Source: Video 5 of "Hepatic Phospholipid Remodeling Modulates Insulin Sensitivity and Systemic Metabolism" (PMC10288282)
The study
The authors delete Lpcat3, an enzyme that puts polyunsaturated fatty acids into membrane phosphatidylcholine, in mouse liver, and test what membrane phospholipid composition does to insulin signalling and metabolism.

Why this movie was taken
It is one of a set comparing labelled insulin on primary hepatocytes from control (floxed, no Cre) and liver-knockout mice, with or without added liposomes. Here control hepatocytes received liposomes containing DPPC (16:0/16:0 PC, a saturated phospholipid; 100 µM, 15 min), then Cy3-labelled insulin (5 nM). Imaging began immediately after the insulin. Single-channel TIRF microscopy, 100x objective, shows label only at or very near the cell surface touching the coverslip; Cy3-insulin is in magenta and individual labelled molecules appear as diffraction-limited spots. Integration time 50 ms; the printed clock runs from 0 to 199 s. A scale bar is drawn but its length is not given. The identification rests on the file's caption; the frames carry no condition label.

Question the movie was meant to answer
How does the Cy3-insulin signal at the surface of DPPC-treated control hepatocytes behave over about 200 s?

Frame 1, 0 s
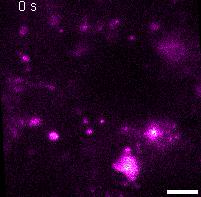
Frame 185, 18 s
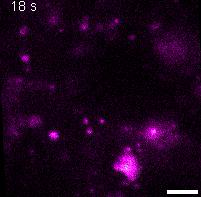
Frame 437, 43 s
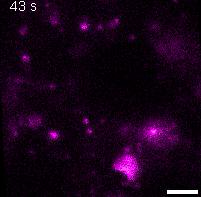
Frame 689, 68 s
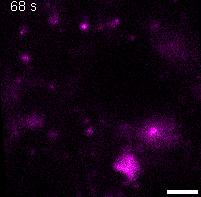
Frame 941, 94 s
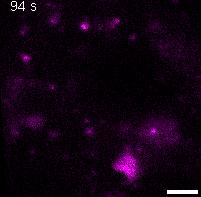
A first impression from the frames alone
One immobile Cy3-insulin site gains label for about 60 s while most label fades, holds about 100 s, then halves in one step. In the frames this site brightens and sharpens in place to about 60 s, stays the brightest compact site to 165 s, and is about half as bright at 169 s with its neighbours unchanged. Bleaching cannot add signal, and a focus change should affect other sites. Inference: a confined receptor cluster recruiting insulin-bound receptors, or an insulin-carrying vesicle settling towards the membrane; the single halving suggests two comparable units, one of which left or went dark. Relief of Cy3 self-quenching as some dyes bleach could also raise the signal, if the dyes are packed tightly.

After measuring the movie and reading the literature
Insulin spot slowly brightens, then abruptly halves
In liver cells given fluorescent insulin, one fixed spot gained light for a minute, held it, then within 0.4 seconds lost about as much as it had gained; 3 of 10 other brightening spots tested did the same, which hints at one unit brightening and vanishing, though the cause was not tested.

The tests that would name the cause (lower laser power, dye lifetime, two-angle TIRF, co-imaged receptor or coat, raw data) cannot be run on this file. What follows is a light trace and inference from it.

The observation holds for this one site. Cy3-insulin signal doubles at the spot's centre over about 60 s while background falls in every quadrant, stays high for about 100 s, and roughly halves within 0.4 s at 167 s. The step is five times the largest plateau fluctuation; seven other sites change by at most 13 counts against 72 here.

The spot also narrows, and the image drifts 0.4 px on the same time course, so focus is a real worry. Blurring the plateau at constant flux predicts a gain image with a dark ring and less than half the flux measured; the ring is nearly absent. Refocusing alone is therefore rejected, but it may supply part of the rise, up to half at the centre. A depth change in the evanescent field remains possible.

What the site gained resembles what it lost: flux 3339 v 3359, width 2.15 v 2.17 px. Other time windows give 2943-3803 v 3267-3917, so the match is good to about 20%. I infer, at about 60%, a persistent broad spot plus one compact unit that brightens and is lost whole.

Counts limit this. Of 11 rising sites fitted, 4 match within 20%: this one and three in untreated knockout cells. Five do not match and two could not be fitted. In four mismatches the loss is larger, as if the unit was already partly visible; in one F/F site the gain is three times the step, which fits accumulation. A shuffle gives p 0.02, on sites chosen after looking. Of 70 abrupt steps in six movies, only 17 followed a rise and 26 followed a fall. Rise-then-step is thus a minority pattern, found by screen in 3 of 5 other movies, with matching in 1.

The ending looks bleach-like: in place, no intermediate frame, no halo. Departure as one carrier is not excluded. The ramp may be approach, drift or dye unquenching.

The paper describes only overall loss; Figures 5G and S4D show stills, this site unmarked. Stepwise loss of ligand spots is known (PMC9131850), as is build-up and sharp drop at scission (PMC3062526). Only the matched gain and loss is left as new, at four sites. Its practical point: abrupt, bleach-like losses occur in all six insulin movies, so fading need not mean internalization.

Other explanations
1) Gradual recruitment of several insulin-bound receptors: explains added flux; needs all added label to leave at once here, but fits F/F+PBS (111,98). About 20% at this site. 2) Focus or stage drift: drift time course matches the rise; this site sharpens while (25,57) and (89,130) blur; other top-row sites also rise. Pure refocusing is rejected by the missing ring and the flux, but it could give up to about half of the 3-px gain (1016 of 1984). Sole cause about 7%; contributor about 50%. Depth change within the evanescent field through drift is not excluded. 3) Relief of Cy3 self-quenching ending in one last dye: not testable here, about 25% for the ramp. 4) Carrier approaching then leaving: about 20-25%. 5) Two spots drifting into overlap: centres of vanished and residual parts agree within about 0.1 px, no arriving spot seen; about 3%. 6) 'Two comparable units': vanished and residual parts differ in width (2.16 v 2.72 px) and flux (3336 v 4667), so the halving is probably accidental. 7) Display clipping or splice: <=1.6% clipped pixels, no repeated frames; unlikely. The first reader's refuter, 'rise in many sites or tracking focus', is partly met (7 of 44 spots rise; drift tracks the rise).

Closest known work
Nearest: PMC9131850 (opened, passages): TIRF of TMR-EGF on living cells with stepwise photobleaching. Same: labelled ligand spots at the surface lose light in steps. Differs: no minute-long gain matched by the step in the passages read. PMC3062526 (opened, passages): clathrin signal builds up slowly, peaks at scission, drops sharply, and hosts can persist ('non-terminal'). Same: rise, drop, residual. Differs: tagged coat and receptor, about 2-s assay; our loss <=0.4 s on a ligand dye. PMC12963976 (opened, passages): INSR-EGFP tracking, no such trace in passages. PMC8336786 (opened by find): only a citation on dye self-quenching. PMC2695004 (opened, one passage): fractionation, no live spots. PMC4648588 (abstract only): immobile EGFR in coated pits. Left as new: only the matched gain and loss, at 4 sites, cause unknown.

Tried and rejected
Rejected: saturation plateau; splice or repeats; regional lamp rise; pure refocusing as sole cause; overlapping drifting spots. Not supported: a bursting carrier with spreading content (no halo, 70 steps, 0.4-s sampling could miss it); a uniform step size marking one dye. Went against my reading: 5 of 9 usable sites without gain=loss, and one with gain far above loss; of 70 abrupt steps only 17 followed a rise >1.2x and 26 followed a fall below 0.83x, so rise-then-step is a minority pattern; match quality depends on windows. Not relied on: crowded or saturated F/F+PAPC risers; fits at width limits. Searches without a matching trace: checks.

